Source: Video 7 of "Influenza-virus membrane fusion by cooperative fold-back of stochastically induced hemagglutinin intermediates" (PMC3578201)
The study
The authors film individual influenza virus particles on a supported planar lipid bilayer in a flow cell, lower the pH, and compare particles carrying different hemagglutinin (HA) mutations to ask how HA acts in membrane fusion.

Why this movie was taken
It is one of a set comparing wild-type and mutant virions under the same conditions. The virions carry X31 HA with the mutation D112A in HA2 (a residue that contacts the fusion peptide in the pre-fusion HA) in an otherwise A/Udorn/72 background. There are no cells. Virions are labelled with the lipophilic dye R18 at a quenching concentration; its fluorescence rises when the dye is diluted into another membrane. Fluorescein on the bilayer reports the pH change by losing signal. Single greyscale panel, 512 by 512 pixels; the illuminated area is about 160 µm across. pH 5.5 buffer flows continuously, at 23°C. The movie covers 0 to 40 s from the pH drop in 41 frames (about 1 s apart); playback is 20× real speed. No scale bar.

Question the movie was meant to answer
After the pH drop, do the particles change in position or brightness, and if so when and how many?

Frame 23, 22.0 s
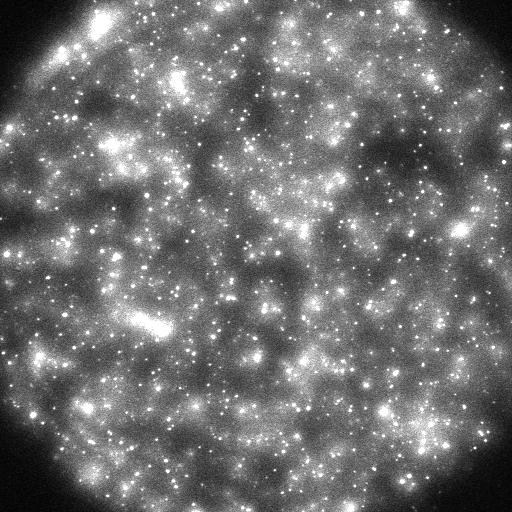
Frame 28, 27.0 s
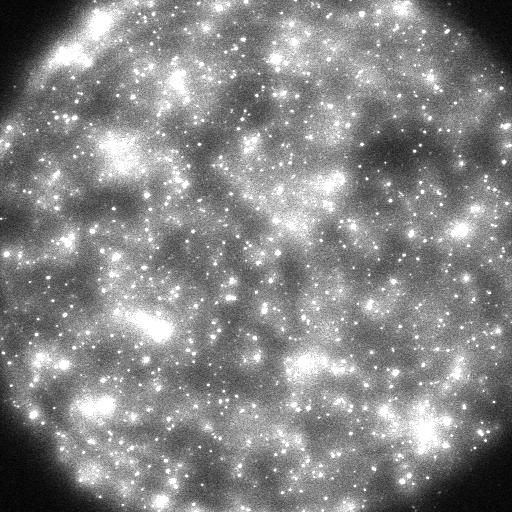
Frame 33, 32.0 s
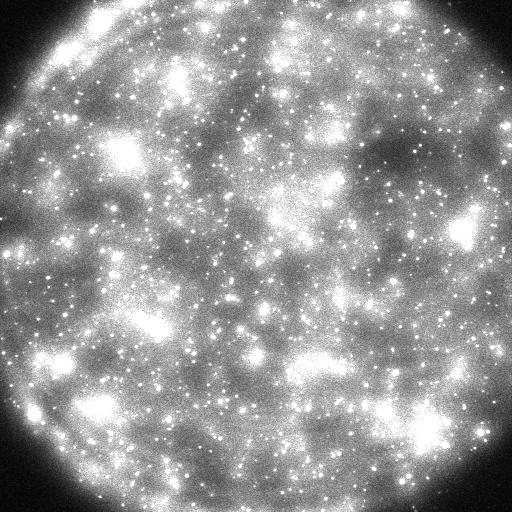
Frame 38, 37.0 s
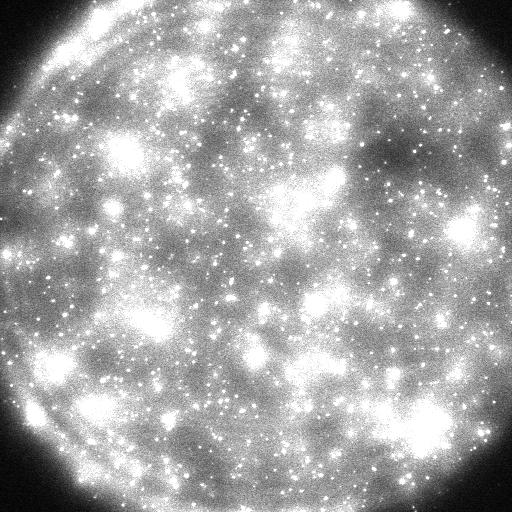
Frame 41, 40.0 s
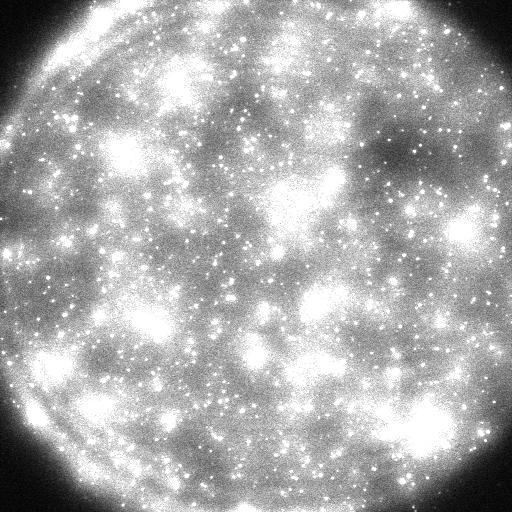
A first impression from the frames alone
Released R18 stops at a steep, nearly straight margin that lasts more than 15 s, as if the bilayer were divided into compartments. From about 24 s to 40 s the membrane on one side of this line stays clearly dimmer than the membrane beside the saturated row. The step is only a few micrometres wide and barely moves. A freely diffusing lipid dye with D near 1 µm²/s should blur a margin over many micrometres in that time. Early single halos do spread by micrometres per second, so the dye is mobile in at least some places. I infer a local diffusion barrier, such as a scratch, a seam between vesicle-derived patches or a line of pinned membrane. If so, haze brightness partly reports compartment size and connectivity as well as the number of fused virions. A standing gradient between steady sources and a sink is the main alternative. The notes treat dark areas as waiting for dye and do not mention sharp straight margins.

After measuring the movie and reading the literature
The dye edge marks crowded viruses, not walls
A sharp, lasting edge in the dye released by flu viruses into an artificial membrane is real, but it is accounted for by more viruses releasing dye on one side while the dye spreads freely, without needing a wall in the membrane.

When influenza particles hemifuse with the flat bilayer, quenched R18 spreads into it and the membrane around them brightens. In Video 7 this haze becomes patchy, and the first reader noticed a steep, lasting edge at lower left. The edge is real: it stays near x≈99 px over frames 16-40, about 2 µm wide (sigma), without broadening. It is only roughly straight, and other places in the field are as steep.

Limits first. There is no FRAP, second dye or pre-drop fluorescein image, so membrane continuity is not seen directly. I tested one margin in one movie. With the margin zone withheld from the fit, errors there are large (20 grey levels without a wall, 26 with), so the model reproduces rather than predicts. A related test in the other movies was mixed: late in Video 1, up to 39.5% of pixels at the feet of steep edges lose more dye than free spreading at D=7 px²/s allows. Bleaching, lower mobility or barriers there remain untested.

For this margin, a wall is not needed. An isolated edge would blur at the mobility of a clear nearby halo, about 0.7 µm²/s. This one is continually renewed. In equal areas, the bright side has 18 particles against 7 before fusion, then 99 brightening events against 41; a looser detection gives 34 against 20. With dye arriving faster on one side and leaking to the other, the edge can hold its width while both sides rise. The dim side does rise, from 93 to 133 grey levels between frames 28 and 40.

Subtracting free diffusion leaves almost no required sink at the margin's foot: 0 to 2.7% of pixels. Release only at detected particles, with no wall, reproduces the width (6.7 px against 6.8) and step (91.8 against 92.4); an impermeable wall raises local error from 4.37 to 10.26. Sources restricted to particles visible before fusion give the same answer, and all nine wall positions tried are worse than none. Synthetic walls show the method detects tight barriers but reads them as leakier than they are, and cannot tell a half-permeable seam from none.

The paper's text passages and the seven figures I viewed do not discuss the haze. The assay protocol already describes freely expanding dye clouds, and true walls between patches are known in polymer membranes. My judgement: observation confirmed, compartment reading not supported, cause of the uneven particle density unknown, low interest.

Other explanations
Impermeable seam, scratch or patch edge: contradicted by; about 0.01.
Partial barrier: the wall fit is biased towards leaky values. Synthetic walls with true permeability 0, 0.1 and 0.3 per 0.6 µm grid link were best fitted at 0.1, 0.3 and 0.5; a true 0.5 was indistinguishable from none (2.94 against 2.90). Real data prefer no wall (4.15; 4.49 at 0.5; 5.19 at 0.3). Strong partial barrier (below about 0.3): 0.03. Weak seam (0.5 or above): not excluded, 0.04.
Locally slow membrane: well-spread halos on both sides near the margin run at about 4-9 px²/s, but some nearby spots barely spread. A halo on the line itself (frame 20, y255 x99) is too contaminated to decide. About 0.03.
Display artefact: the margin is present from frame 16, before saturation matters. Early background is 15.1 on the dim side against 19.2, which may include spot light or a small fixed illumination difference. About 0.01.

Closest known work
Nearest opened: PMC3150058 (passages), the method protocol. Same assay; it reports an "outward expanding fluorescent cloud" demonstrating free dye diffusion, and warns that surface defects prevent bilayer spreading. It differs in a dextran cushion, another dye and no analysis of merged haze. What is left as new is only a local measurement that one haze edge follows source density.
PMC9097520 (opened at passages): adjacent supported polymer patches keep different brightness because a gap of about 100 nm stops dye exchange, a true barrier of the kind proposed; its abstract says lipid patches, unlike polymer ones, fuse spontaneously.
PMC4704007 (not opened; abstract): dye diffusion of 2-3 µm²/s in a glass-supported lipid bilayer, faster than the apparent values here.
PMC3578201: the source.

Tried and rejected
Widening as the square root of time: the margin does not widen, but that test assumes a step left alone, while sources keep renewing this one.
Left-right halo asymmetry at the line: contaminated.
Field-wide correlation of haze with smoothed brightening events, r=0.93-0.96: partly circular, not used as proof.
Pooled median D of 3-5 px²/s includes spots that brighten without spreading. At D=5 no wall still beats the wall (6.81 against 11.82); at D=1 the two are nearly equal and both fit badly (24.3, 25.3). Fits improve up to D=10, the largest tried, so the model does not pin D. At D=10 the mean profile needs a sink down to −1.6 at the dim foot.
Control walls: x=70 and x=140 made little difference, x=120 also worsened the fit (8.22), so worsening is not unique to this line.

